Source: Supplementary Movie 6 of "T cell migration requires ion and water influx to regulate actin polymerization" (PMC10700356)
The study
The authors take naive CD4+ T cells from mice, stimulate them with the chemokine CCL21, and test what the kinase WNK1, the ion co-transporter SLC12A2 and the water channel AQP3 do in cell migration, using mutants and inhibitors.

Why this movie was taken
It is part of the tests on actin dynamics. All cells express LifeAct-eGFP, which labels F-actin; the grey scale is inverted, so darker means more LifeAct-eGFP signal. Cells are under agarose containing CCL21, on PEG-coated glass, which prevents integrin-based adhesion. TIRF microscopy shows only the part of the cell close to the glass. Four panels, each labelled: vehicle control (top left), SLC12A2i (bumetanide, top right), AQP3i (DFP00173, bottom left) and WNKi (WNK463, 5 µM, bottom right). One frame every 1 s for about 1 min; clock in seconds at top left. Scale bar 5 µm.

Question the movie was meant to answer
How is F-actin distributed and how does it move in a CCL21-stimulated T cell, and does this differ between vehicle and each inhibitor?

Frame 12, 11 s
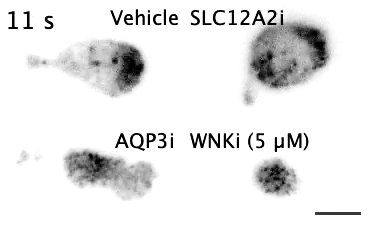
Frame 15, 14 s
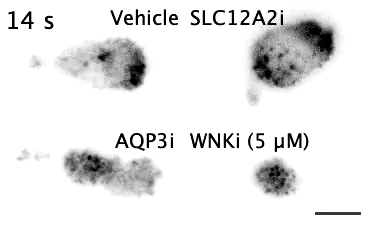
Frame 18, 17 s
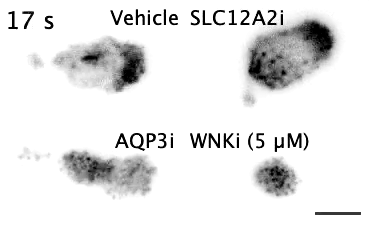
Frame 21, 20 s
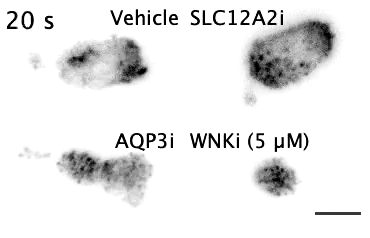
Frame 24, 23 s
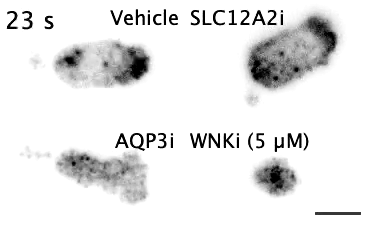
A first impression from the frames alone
One F-actin focus seems to travel from the front into the uropod and persist there for most of the recording. In the sampled frames, the focus released near 11-13 s can be followed without an obvious break. It moves rearward until about 26 s, stalls, is carried further back as the rear draws out (30-35 s), and becomes the dense spot inside the previously pale uropod from about 38 s, still faintly visible at 59 s. The travel is roughly 6 µm and the apparent lifetime over 40 s. The notes treat the flowing focus and the uropod focus as separate episodes. Many leukocyte cortical actin filaments turn over faster than this, so the focus may be a stabilised or continually renewed structure. It could be a bundled or myosin-rich node, or an actin comet on a membrane compartment. It could also deliver front-born material to the uropod. Continuity across the stall near the rear is an inference.

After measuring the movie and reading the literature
Front-born actin patch ends up in the tail
In one untreated T cell that is held in place, one dense patch of actin filaments slides from the front to the rear and then remains visible as the bright spot of the tail, while most smaller actin spots on similar routes fade before they get there.

A T cell under agarose on PEG cannot grip the glass, so the actin network built at its front slides backward inside a nearly stationary cell. Does one dense spot in that stream really reach the tail and stay there?

What cannot be tested comes first. There is one vehicle cell, one imaging plane and one label. Whether the filaments persist, and what holds them, is out of reach, and this is one event in 1 of 4 cells.

The visible structure is continuous. A focus leaves the frontal cap at 11 s and is found in every frame to 59 s; tracking backward returns to the same point. Tracking alone is weak evidence, because trackers started on other foci later jump to the same tail spot. The stronger test is whether the pixels stay connected. They do at every threshold, and through the doubtful passage at 29-37 s successive outlines share at least 86 pixels. The patch travels 7.6 µm, first at 24 µm/min, like a neighbouring focus (27 µm/min) and the paper's vehicle median.

Of six moving objects in this cell only this one, the largest, becomes the tail spot. One faint early focus may also reach the tail neck, so the contrast is not absolute.

The focus is not an unchanged particle. It draws out into a streak with several peaks; its excess signal rises to about 35 thousand units, falls below 10 thousand at 32 s and partly recovers. At the loosest threshold it takes in another focus. Dispersal, merging, new actin and height changes could all contribute. In the SLC12A2i cell a dense rear spot appears in place within about four seconds, so a tail can brighten without delivery.

My reading is retrograde flow carrying a large patch into a slow, narrowing rear, with loss and addition on the way (0.65). Stabilisation by myosin or ERM proteins is possible (0.15) but unmarked.

The paper already shows the first half: Supplementary Fig. 8a appears to be this cell, flipped, with arrowheads on this patch to the rear edge, and its kymograph holds the later band without comment. Its first two arrowheads seem to mark an earlier focus (inference). In detached Dictyostelium, foci also flow rearward, but actin does not pile up there without a stabiliser; lymphocytes in vivo often have their strongest LifeAct signal at the uropod. What is left as new is the second half, in one cell: passage into the tail and persistence. Movies 4 and 5 cannot test it.

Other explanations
1. Separate rear assembly or change of height. FOR: SLC12A2i rear box mean 10 at 30 s to 135 at 34 s, backward track lost at 31 s, separate object starting at 32 s at the +40 local mask (at +30 no such separate object is listed); the old pale vehicle tail almost vanishes at 28-31 s, so height does change. AGAINST: in the vehicle cell at least 86 px overlap per step at 29-37 s. 0.1 as the whole origin; likely as a contribution.
2. Stabilised node (bundled, myosin-rich or ERM-anchored). FOR: outlives foci A, C2 and D (about 10-18 frames) about threefold. AGAINST: shape and signal change; no marker. 0.15.
3. Actin comet or coat on a membrane compartment. AGAINST: same direction and speed as focus A; spreads into a streak. No membrane marker. 0.05.
4. Merging of several foci into one apparent object. FOR: several peaks at 19-26 s; focus C is absorbed at the loosest mask. AGAINST: C and D stay separate at +45 and +60. Likely as a contribution (0.4), not as the origin.
5. Drift. AGAINST: front edge stays at about 145-164 px while the patch crosses the cell. After 30 s part of the movement is the rear drawing out.

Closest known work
Nearest: PMC10700356 (source, opened): the same patch marked from cap to rear edge. Left as new: about 30-59 s, the passage into the tail and the persistence there, in one cell.
PMC12849310 (opened, passages): detached Dictyostelium, TIRF LifeAct; actin foci flow rearward and flow slows toward the posterior. Differs: no excess accumulation at the posterior unless jasplakinolide is added, and faster turnover there.
PMC6581778 (opened, passages): lymphocytes with LifeAct-GFP in vivo often peak at the uropod; no origin by flow shown.
PMC5725580 (opened, passages): actin retrograde flow in migrating T cells; fate of foci not in the passages read.
PMC3619129 (abstract only): ERM proteins and flotillins in T-cell uropods.
PMC4355629 (abstract only): WASP-dependent actin foci at the T-cell synapse.

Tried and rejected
Asked whether the tail spot was a different spot: not supported. Asked whether forward tracking alone proves it: no, it jumps to the tail spot from other foci too; replaced by connected objects. 'All other foci fade before the tail' was narrowed because faint focus E0 may reach the neck. Same capture in SLC12A2i: rear spot forms in place. AQP3i: the rear spot follows back only weakly (contrast 20-27 at 49-50 s), no safe origin; the mask output for AQP3i in a check was cut off and is not used. Movie 4 kymographs do not resolve foci. Conserved mass and 'the same filaments for 48 s' are not supported.

